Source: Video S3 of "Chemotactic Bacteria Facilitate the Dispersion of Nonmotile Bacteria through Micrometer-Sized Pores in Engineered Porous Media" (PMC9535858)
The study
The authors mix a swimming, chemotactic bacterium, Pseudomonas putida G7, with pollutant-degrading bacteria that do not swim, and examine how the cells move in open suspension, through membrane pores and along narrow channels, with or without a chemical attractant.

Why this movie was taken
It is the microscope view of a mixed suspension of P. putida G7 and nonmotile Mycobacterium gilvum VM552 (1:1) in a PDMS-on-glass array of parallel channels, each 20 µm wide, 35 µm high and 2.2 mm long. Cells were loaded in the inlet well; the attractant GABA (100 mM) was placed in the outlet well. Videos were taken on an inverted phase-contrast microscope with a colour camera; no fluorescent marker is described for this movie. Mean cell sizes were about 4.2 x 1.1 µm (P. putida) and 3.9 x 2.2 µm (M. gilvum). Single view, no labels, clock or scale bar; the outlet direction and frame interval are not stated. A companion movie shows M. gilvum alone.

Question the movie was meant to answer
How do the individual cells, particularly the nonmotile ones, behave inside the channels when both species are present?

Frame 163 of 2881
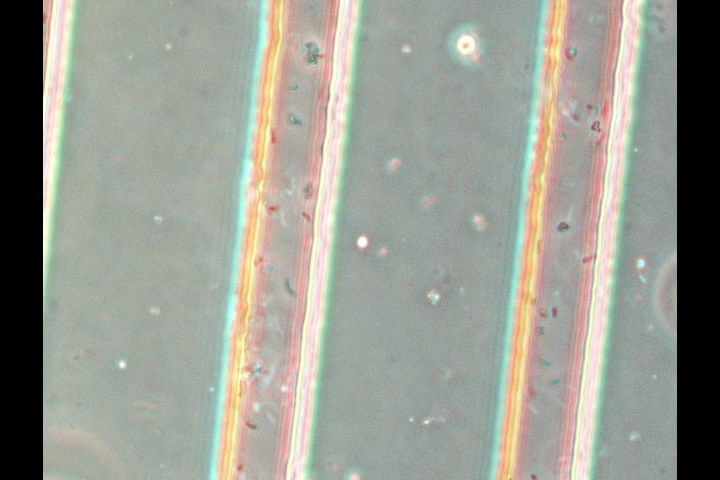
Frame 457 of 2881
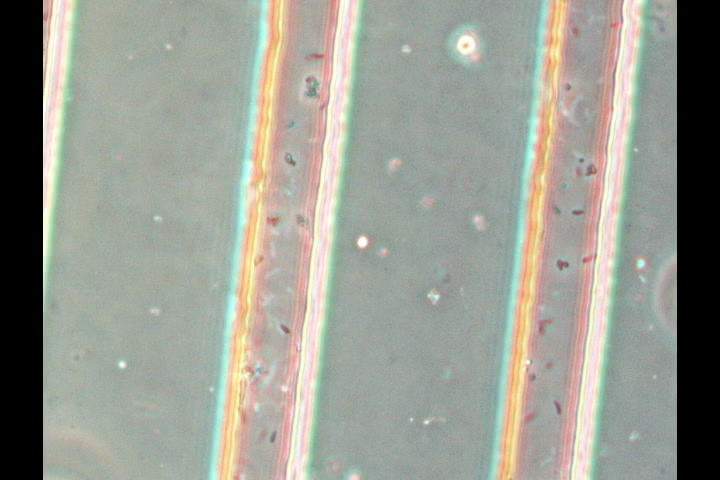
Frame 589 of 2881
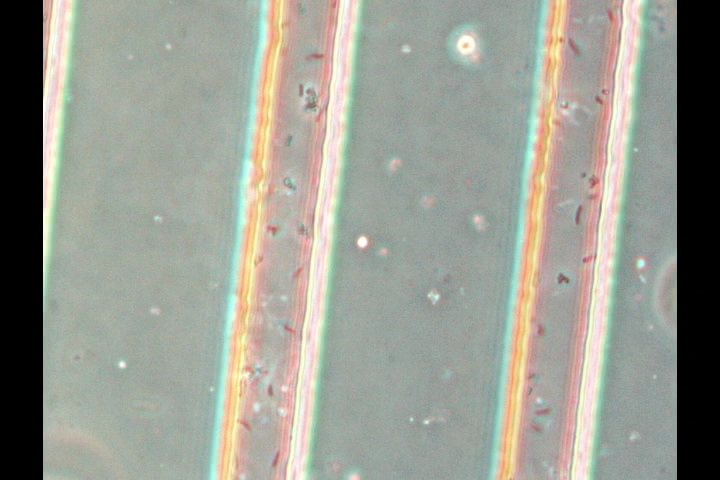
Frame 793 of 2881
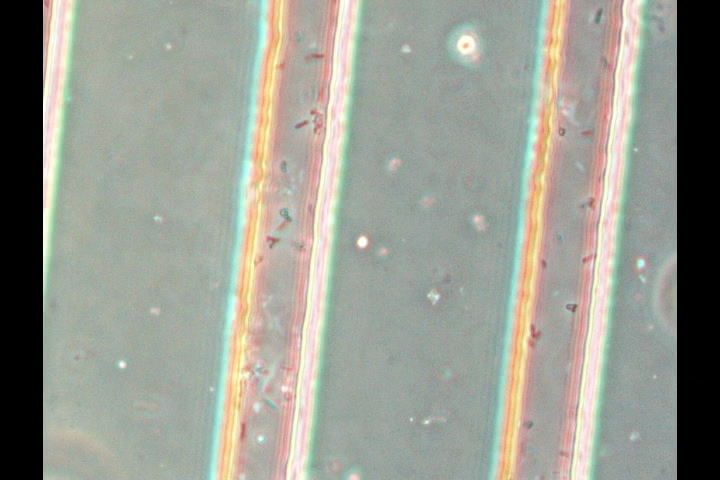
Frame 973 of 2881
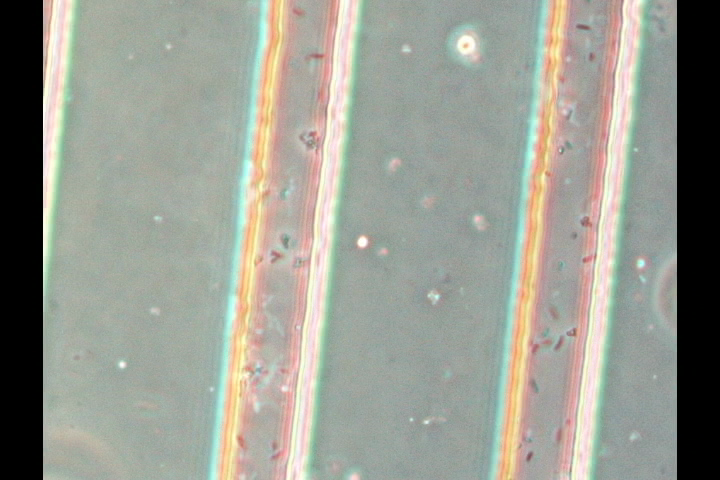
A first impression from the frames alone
Swimmer kicks often act on bodies at rest and mostly leave them farther downstream. At about 61-91, 1130-1160 and 2151-2181 the target was nearly still before the encounter, moved 2-4 µm downstream within about 30 frames, and slowed again. At 300-335 the body first went upstream with the rod but ended downstream. At 61-91 the rod itself was going upstream. A simple push should follow the swimmer's direction, so the shared downstream outcome suggests that kicks may free or lift slow bodies into faster fluid, letting flow set the direction. The selected events are few and biased toward visible steps.

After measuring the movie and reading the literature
Swimmer nudges show no proven downstream preference
Passing swimmers sometimes jolt non-swimming bodies by 2–3 µm, but once each body's steady drift is subtracted no downstream preference was established, and release into faster flow was not shown.

The decisive tests, reversing or cancelling the flow and measuring height, cannot be run on this movie, so the cause of the jolts stays open. What can be asked is whether encounters move bodies downstream more than their drift would.

The jolts are real. All four named steps belong to one body in the right channel, which advanced 6.7 to 12.0 px in 30 frames, about 2–3 µm, visible in the frames. Only two of the four began nearly still. Large downstream excess is commoner near swimmers: 4.1% of 147 windows within 16 px, none of 115 beyond 40 px.

Most of the downstream outcome is drift. Tracked bodies in both channels mostly slide at 0.05-0.19 px per frame while debris on the PDMS stays put, so 95% of all windows end downstream, against 93% of encounters. My first corrected test found no excess in 87 encounters (p=0.44), but it mistimed some named events. A second detector, using whole bouts and no rod linking, captured three of the four and a clear clump event. Over 64 bouts it gave +0.04 px (p=0.55), with 36 of 64 beyond drift; 15 slow-before bouts gave p=0.85.

Some measurements lean the reader's way. The 24 largest excursions split 12 and 12, but 10 of the 12 downstream and 5 of the 12 upstream lie near tracked swimmers (p=0.09). The strongest 34 bouts lean downstream (p=0.14), as does the reader's own body at every threshold. Slow windows with an encounter gain 0.44 px (p=0.15). None is established; a small or rare bias is not excluded.

The named events are partly timing. Each followed a shortfall, and three of four net only about the drift or less over 150 frames; 301 gained. Contrast and sharpness do not follow speed in the main body and only weakly in another, giving little support to lift.

The reader was right that simple pushing does not explain 61-91 or 301-335. In both, and in the clump at 2286-2321, the body goes downstream as a swimmer leaves upstream. A wake or contact loop is plausible but untested. Loops and jumps of passive particles among bacteria and algae are published.

The source paper attributes this transport to pushing, dragging and turbulence and plots two left-channel bodies. Without swimmers, marked cells moved 6–14 µm in an hour. So the drift could be leakage or a flow the swimmers make together; this movie cannot tell.

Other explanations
1) Swimmers free or lift slow bodies into faster fluid: about 12%. For: the downstream leanings above; slow-before windows with an encounter gain +0.44 px within bodies (38 vs 67 windows, p=0.15; pooled 2.59 vs 1.61 px, 28 vs 52 windows, a check, body identity uncontrolled). Against: slow-before bouts show no gain (15 bouts, p=0.85); R1 speed does not follow sharpness or contrast (rho 0.11, 0.03, -0.08). R2's is 0.25 for sharpness and 0.23 for brightness, a weak point in its favour. Focus is only a proxy for height.
2) Plain push along swimmer direction: sign match 0.53, correlation 0.06 (90 encounters). Fits 2151, not 61 or 301. Broken rod tracks make direction noisy.
3) Push then backwash: seen as motion in 3 of the events inspected (61-91, 301-335, clump 2286-2321): body goes downstream as the rod leaves upstream. Signed average of 18 closest contacts +0.44, +0.50, +0.53, then -0.86±0.36 px, uncorrected and absent or weaker at 14 and 18 px. About 35% as a contributor to the best explanation. Mechanism untested.
4) Tracking artefact from merging: rejected for the 4 named steps (seen), not for all 64 bouts.

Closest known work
Nearest opened: PMC11509676 (passages): colloids in dilute motile bacteria show semi-loops and jump-like displacements from near-field collisions. Same: rare swimmer kicks on passive bodies. Differs: air-water interface, no channel or drift. PMC4992151 (opened, passages): algae cause loops and rare entrainment jumps; different swimmer. PMC9535858 (source, opened): pushing and co-transport, no signed encounters. PMC10723115: search opening only. Left as new: only the drift-corrected test in this movie, which did not establish a direction.

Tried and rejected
Linked-track encounter test: kept but downgraded, since it mis-scored some named events; replaced by the unlinked bout test, which itself misses the 61 event at the middle threshold and 1131 at the high one. Focus as lift: no relation in R1 or L1, weak in R2. Swimmer direction: no correlation at four distance cuts. Track L6 dropped after a check. Code errors in checks were rerun in 30 and 31. Only every 5th frame is available.

